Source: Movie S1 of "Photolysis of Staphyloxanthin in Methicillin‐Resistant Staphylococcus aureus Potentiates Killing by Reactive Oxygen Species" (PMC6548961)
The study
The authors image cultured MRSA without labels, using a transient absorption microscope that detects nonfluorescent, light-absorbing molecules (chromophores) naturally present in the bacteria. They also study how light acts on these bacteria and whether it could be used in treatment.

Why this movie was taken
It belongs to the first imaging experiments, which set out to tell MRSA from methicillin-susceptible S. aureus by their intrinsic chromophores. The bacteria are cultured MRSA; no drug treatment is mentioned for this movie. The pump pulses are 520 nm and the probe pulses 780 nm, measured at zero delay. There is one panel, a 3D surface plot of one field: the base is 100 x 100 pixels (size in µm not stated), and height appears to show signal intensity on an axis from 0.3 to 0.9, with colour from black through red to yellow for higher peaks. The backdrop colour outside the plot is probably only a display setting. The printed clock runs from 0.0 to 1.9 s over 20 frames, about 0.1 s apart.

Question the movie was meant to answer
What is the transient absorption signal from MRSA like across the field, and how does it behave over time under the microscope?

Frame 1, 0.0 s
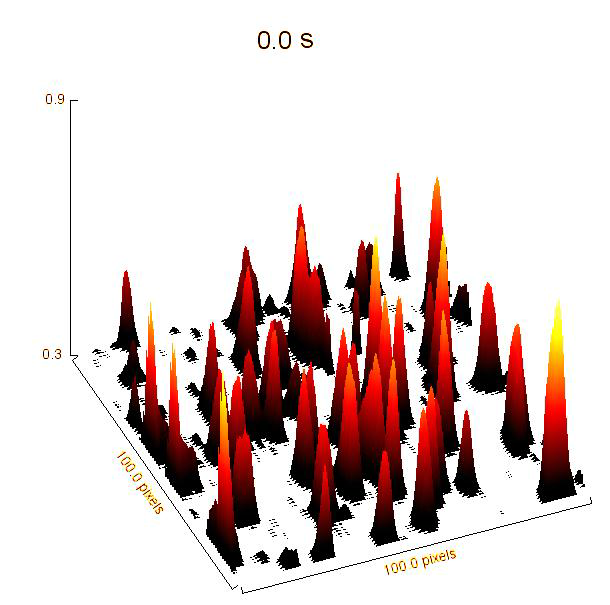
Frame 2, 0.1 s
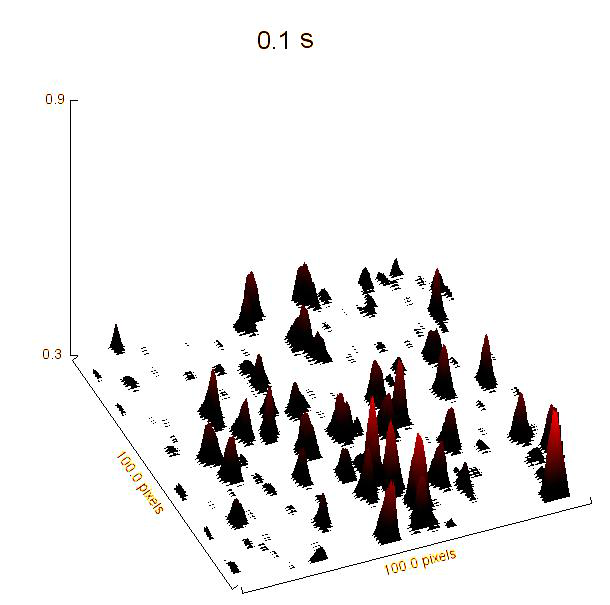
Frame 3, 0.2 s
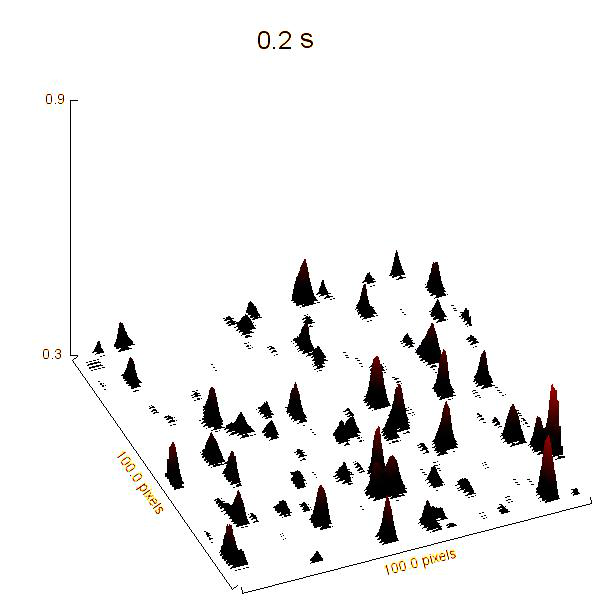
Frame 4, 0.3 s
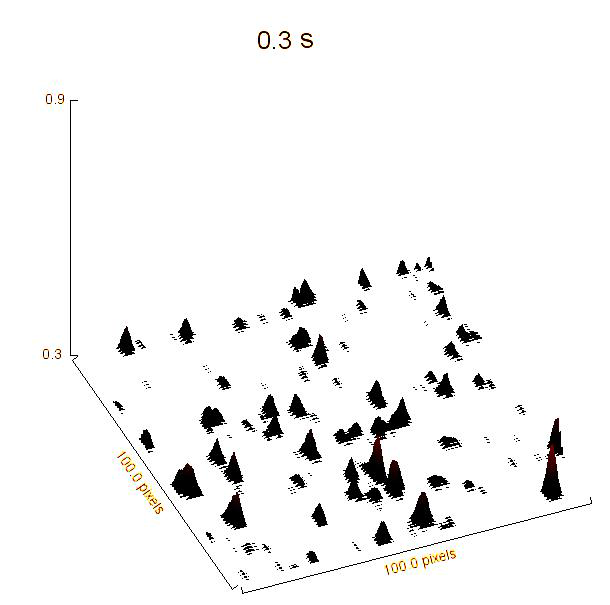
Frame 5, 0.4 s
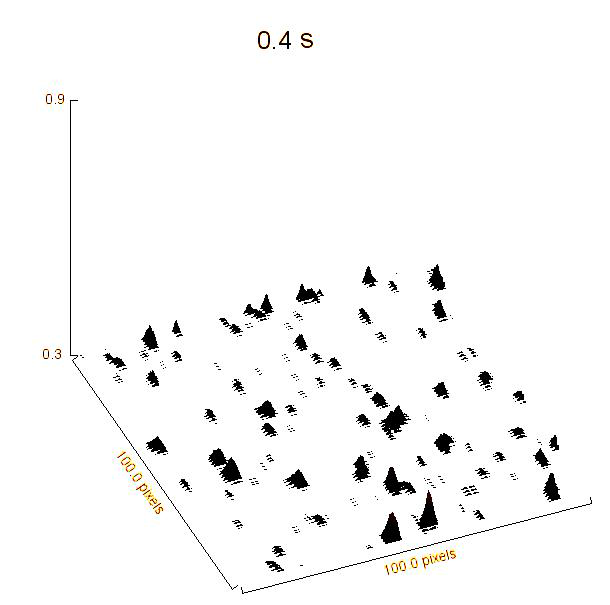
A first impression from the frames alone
Fractional loss slows: over half in the first interval, then about a third per interval. Seen: signal above 0.3 falls by more than half between 0.0 and 0.1 s, then by roughly a third per 0.1 s to 0.5 s. The strong right-corner cell shows this alone: its height above the floor roughly halves at first, then shrinks in smaller steps to 0.3 s. Inference: most of the field is empty, so true background lies at or below 0.3. Subtracting a floor set above background would make a single first-order decay look faster with time, yet the opposite is seen. The slowing therefore favours pairwise reactions of crowded excited carotenoids, two pigment pools, or uneven light dose. Notes cite other transient absorption work proposing triplet-pair reactions (PMC7080515). Noise peaks can inflate the later values.

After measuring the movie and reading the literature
Pigment signal loss slows as bacteria bleach
In this one movie, the golden-pigment signal of MRSA more than halves in the first tenth of a second and then fades in smaller fractional steps, a decay that the paper itself plots and fits as second-order bleaching.

The observation is confirmed for one movie of one field; its mechanism is not established. MRSA cells lose their pigment signal within a second, and the largest fractional loss is in the first 0.1 s. The surface above 0.3 keeps 0.44 of its silhouette, then 0.68, 0.68, 0.62 and 0.70. Of 49 summits, 24 could be matched to the next frame, and 20 of these lost more than half their height. Of 13 followed through three frames, 11 lost a smaller fraction in the second step; counting the 11 that vanished as failures gives 11 of 24. After subtracting late noise, the silhouette shows one large step and no further slowing. The corner cell roughly halves (192 to 94 px), then by eye shrinks more slowly to 0.3 s, before halving again.

The reader's floor argument holds when background lies well below 0.3. In simulations with background near the floor, a single exponential can look flat or slow. The paper's Fig. 1b, not cut at 0.3, still shows the pattern: 0.44, 0.76, 0.70, 0.76, 0.82.

The paper reports this as its opening result. It fits the decay with a pure second-order time constant of 0.15 s, draws triplet pairs reacting, and shows slower bleaching after naftifine, no bleaching in the CrtM mutant and little effect of oxygen. A follow-up from the same group, PMC7080515, relies on the same kinetics. The checks that the reader proposed, apart from fits to many single cells, were already done.

Which mechanism causes the slowing remains open. For Fig. 1b, second order beats one exponential (AICc -146.5 against -102.0), but a stretched exponential ties, and without the first point an exponential with a constant residue is almost as good. The silhouette itself fits a mixed curve better than pure second order, though that measure is unreliable. Pump power has a weak effect, which saturation or bleaching during the first scan might explain (inference). Fig. 1d, with few points and a forced zero, shows no slowing; S3 and the colony lack the outsized first step. A first-frame contribution is therefore not excluded. Whether brighter cells lose more could not be settled (p = 0.24, n = 24).

I commit to genuine non-exponential pigment bleaching (85%), with pairwise reaction the likeliest single cause (45%) ahead of a spread of rates (35%). Raw single-cell traces would decide. No other movie can test repetition. The score is low because the paper already plots, fits and explains the finding.

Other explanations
1. A spread of bleaching rates (two pools, aggregated vs free pigment, dipole orientation): about 35%. For: stretched exponential ties with second order. Against: slower naftifine bleaching is expected from pair reactions and needs a changed pool here. Orientation alone fits worse (best AICc -129.2). Missing test: polarisation or aggregation change. 
2. First order plus an unbleached residue or cross-phase background: about 10%. For: nearly equal to second order once t=0 is dropped; paper reports cross-phase background in the CrtM colony. Against: -118.0 vs -146.5 with t=0; Fig. 1h still curves. 
3. Display floor and noise alone: under 5%. With background well below 0.3, simulated exponentials accelerate, as the reader argued; with background at or near 0.3 they can look flat or slow, so the reader's argument is not general. Against this rival: Fig. 1b is not cut at 0.3 and slows. 
4. First-frame artefact (switch-on, refocus, movement): about 5-10%, not excluded by the movie. For: almost all slowing is in the first interval; S3 traces keep about 0.65-0.7 after it and the colony more, so the outsized step is not general. Against: 24 summits stay in place vs 3.0 by chance.

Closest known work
Nearest: PMC6548961, the source (opened in passages, figures and supplement): same observation and same second-order reading. Left as new: nothing in the observation; only the note that a stretched exponential fits Fig. 1b as well. 
PMC7080515 (opened in passages): same group builds on second-order, triplet-triplet kinetics with nanosecond pulses, and adds singlet fission in aggregates; Raman colony kinetics, not this movie. 
PMC6271172 (opened in passages): stretched-exponential bleaching of labelled sterols in cells; different dye, same alternative kinetics. 
PMC10745725 (abstract opening only, not opened): 460 nm light with H2O2; no such kinetics there.

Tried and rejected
Brighter cells losing more in the first step: inconclusive (Spearman -0.25, p = 0.24, n = 24). Later-pair correlations (-0.68, -0.90) are biased by the detection limit and regression to the mean, so not used. Automated corner-cell heights in frames 3-4 merge two cells. Summit detection finds none from frame 8 on, so late cell tails cannot be fitted. Silhouette fits favour a mixed first/second-order curve (AICc -153.6 vs -135.7 for pure second order), against a pure second-order reading, but area depends on floor and noise, so I do not use them to choose a mechanism. Photoselection fits worse. Fig. 1b, 1h, S3 and S4 values are read by eye; Fig. 1b, 1d and S3 are normalised towards zero at the end, which hides residual signal.

